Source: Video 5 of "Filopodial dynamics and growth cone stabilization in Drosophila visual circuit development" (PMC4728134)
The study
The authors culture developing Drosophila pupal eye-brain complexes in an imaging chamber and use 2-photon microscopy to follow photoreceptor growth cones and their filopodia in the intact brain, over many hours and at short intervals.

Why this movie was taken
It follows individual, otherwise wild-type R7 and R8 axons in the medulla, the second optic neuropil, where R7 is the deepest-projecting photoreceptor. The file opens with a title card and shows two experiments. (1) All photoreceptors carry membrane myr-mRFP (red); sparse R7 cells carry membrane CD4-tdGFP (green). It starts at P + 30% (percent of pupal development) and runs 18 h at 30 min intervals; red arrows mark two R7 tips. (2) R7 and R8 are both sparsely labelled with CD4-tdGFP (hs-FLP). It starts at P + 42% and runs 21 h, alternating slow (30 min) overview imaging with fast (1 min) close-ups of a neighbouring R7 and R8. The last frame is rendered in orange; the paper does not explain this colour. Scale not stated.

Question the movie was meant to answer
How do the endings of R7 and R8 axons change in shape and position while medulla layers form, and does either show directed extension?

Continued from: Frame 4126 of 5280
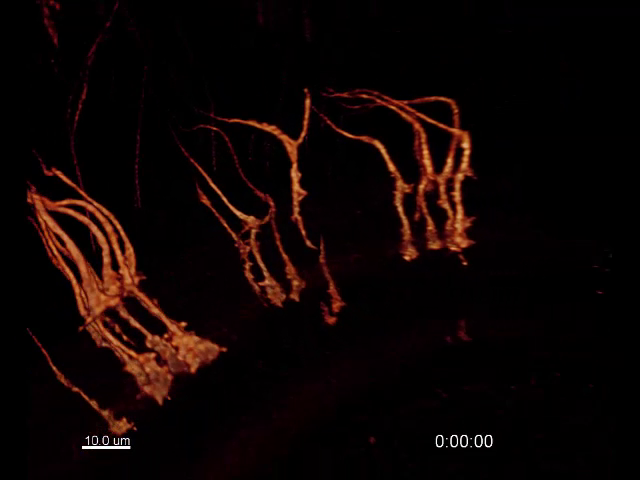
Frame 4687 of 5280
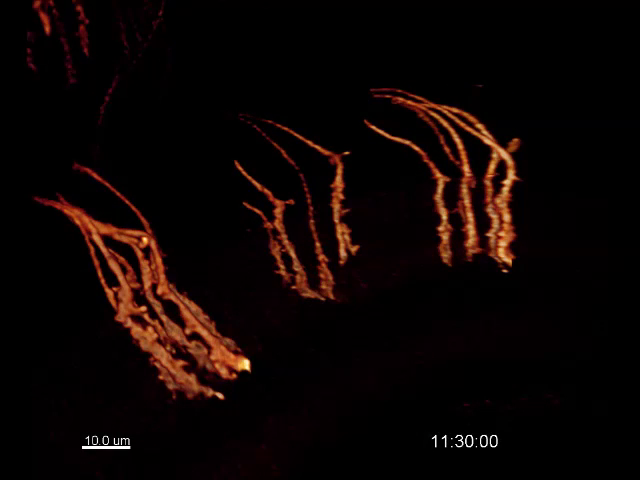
R8 is converting its leading process into a terminal, after one more overshoot. At 0 h the isolated R8's deep process was slender; it forked at 0.5 h, and at 1 h a thin tip reached about 4 µm deeper before withdrawing by 1.5 h. By 3.5 h the process was thicker toward the tip, and by 11.5 h it is a knobbly column with short side projections, merging with the narrowed old plate. Its tip ends at roughly the reach it started with, above R7's level, so extension has given way to consolidation. This supports the authors' caption that the extension thickens and defines R8's terminal layer. Other live imaging likewise saw brief excursions after R8 tips settle, and the old growth cone shrinking while the process fills out, with the presynaptic protein Brp accumulating [PMC5108592]; no synaptic marker is shown here. Membrane delivery and microtubule entry probably stabilise it.

In the far cluster, the second free-ending process is no longer separate by 4.5 h and seems to join a thickened column. R7s also replace their broad growth cones with long, lumpy columns, while their shafts there lengthen by perhaps 3 µm. The faint process beyond one R7 never becomes a shaft, although bright, cut-off tips suggest some endings reach the edge of the imaged volume.

One axon arm above R8 is missing by 11.5 h, but R8's terminal persists; retraction and cropping cannot be distinguished.

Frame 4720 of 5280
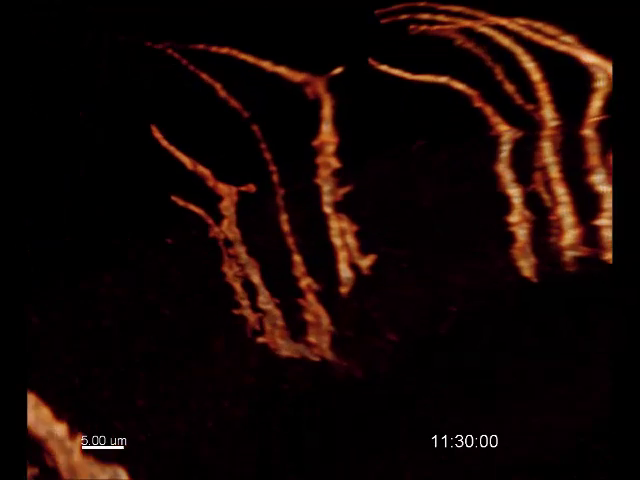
No developmental time passes, since the clock stays at 11:30, but moving closer shows that R8's new terminal is more elaborate than a simple column. The isolated R8 carries irregular swellings and short spurs, and its deepest part appears to divide into two arms: one continues toward the tip, and the other angles sideways for several micrometres to a small fork. My "column with short side projections" therefore understated it, although an overlapping process could mimic the second arm. R8 is probably shaping membrane within its column to meet partner neurons, now that deep extension has slowed.

Its neighbouring R7 keeps a thin, beaded shaft that broadens only near its deeper ending. A dim trace just beyond R7 is too faint to separate a filopodium from background, and no thick leading shaft is visible. The old R8 plate has blended into the column, so measuring from the axon bend would overstate R8's new growth.

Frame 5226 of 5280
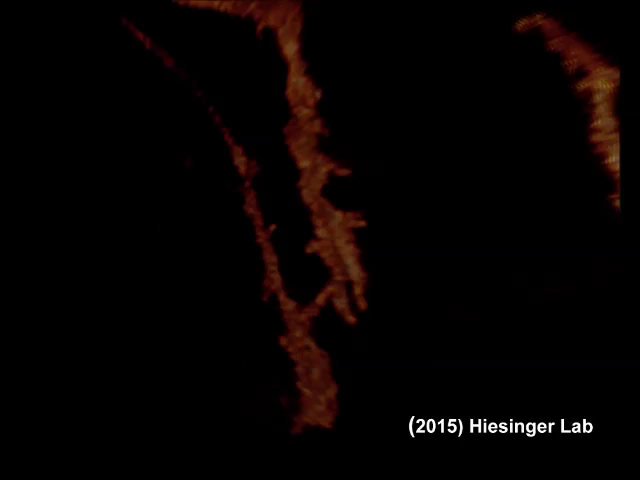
R8 and R7 now hold their layers while their terminals keep exploring sideways. In this last hour, about 19-20 h after P + 42%, neither cell sends out a lasting deeper process, so depth is largely settled even though shape is not. R8's deepest finger still fluctuates: its tip starts 6 µm short of R7's, is about 8-9 µm short from 27 to 45 min, and regrows to about 6 µm short by 51 min.

At 0 min, short stubs on R8 and R7 face each other. A thin process spans the roughly 3 µm between them at 15-24 min, the gap is open from 27 to 42 min, and a link returns at 45-48 min, opens at 51 min and is broader at 54-59 min. The terminals thus meet or overlap repeatedly rather than forming one steady bridge; whether the last link lasts is not shown, and projection cannot prove contact. Meanwhile R8's sideways fork withdraws by 45 min and its deep tip resolves into two fingers, so the arm described before was a temporary protrusion. Local actin turnover probably drives this.

The movie's text says synapses form now; such probing could help find partners, but no synaptic marker is shown. Overall, the followed R8 reached its layer by active extension, whereas R7 was never seen to form a leading shaft.

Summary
R7 and R8 enter the medulla already sorted into two temporary layers, then reach their later depths differently. From P + 30%, R7's bushy growth cone stayed anchored and formed a varicosity about 4-5 µm behind its tip by 2.5 h. R7 lay about 10.5 µm below the R8 layer at the start, 14 µm by 5 h and 18 µm by P + 50%, when its ending had become columnar. Its filopodia came and went, and none became a leading shaft. Expanding neuropil probably carried R7 while it added membrane.

In the second brain, at P + 42%, one isolated R8 held an 8 µm deep filopodium for 10 min, lost half of it in about 6 min and was down to about 2 µm by 49 min. In the next slow recording its deep process reached 5 µm at 1 h, shortened, and regrew from 4 h to nearly 8 µm by 5.5 h. It then advanced in two bursts, about 2 µm within 6 min and 2.5-3.5 µm between 45 and 54 min. Over the following 11.5 h it overshot once, withdrew and thickened into a terminal. In the last hour, R8 and R7 kept their layers but probed sideways. Actin and microtubules probably drive these changes, but neither was labelled.

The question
The movie answers the question partly: clearly for the followed R8, less completely for R7. R8 extended actively, by repeated advance and partial withdrawal. Frame 2993 shows its withdrawn probe, frames 3686-3752 its new process, frame 4082 the result of its two advances while the plate and R7 moved much less, and frames 4687-5226 its conversion into a terminal.

R7 changed from a broad growth cone to a longer column (frames 254, 969, 1156, 1827 and 2003) and deepened from the first hours without a visible leading shaft. This fits passive displacement, but slow coordinated advance or brief protrusions between 30-min samples remain possible, and the incoming neurites were unlabelled. Other R8s probably extended too (frame 4126), but overlap obscured them.

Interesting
1. R8's first deep probe failed, and several excursions of different length followed before one lasted. The sequence is clear; why the last one held is a guess. In other work, R8s lacking the Netrin receptor Frazzled still reach and recognise the target layer but do not stay attached [PMC5108592], so the deciding step may be attachment rather than outgrowth. Imaging *frazzled* mutant R8s every minute, with microtubule plus-end markers, would test whether the processes extend normally and then fail to stabilise.

2. R7 gained about 3 µm in both shaft and ending, suggesting growth along its length under tension. Confidence is moderate; the P + 30% panel keeps the live view's spacing, so a shared scale is likely. Photoconverted marks along the shaft would locate growth, and laser cuts would reveal tension.

3. R8's sideways process met or overlapped R7's axon on and off at P + 42%, and a link between their terminals formed, broke and re-formed in the last hour. Adult R7 and R8 of the same column inhibit each other [PMC11133737], but whether these two cells share a column is not shown. These could be transient partner contacts; confidence is low, because projection cannot prove contact. Two-colour imaging, GRASP (a contact-dependent split GFP) with Brp, and electron microscopy would test this.

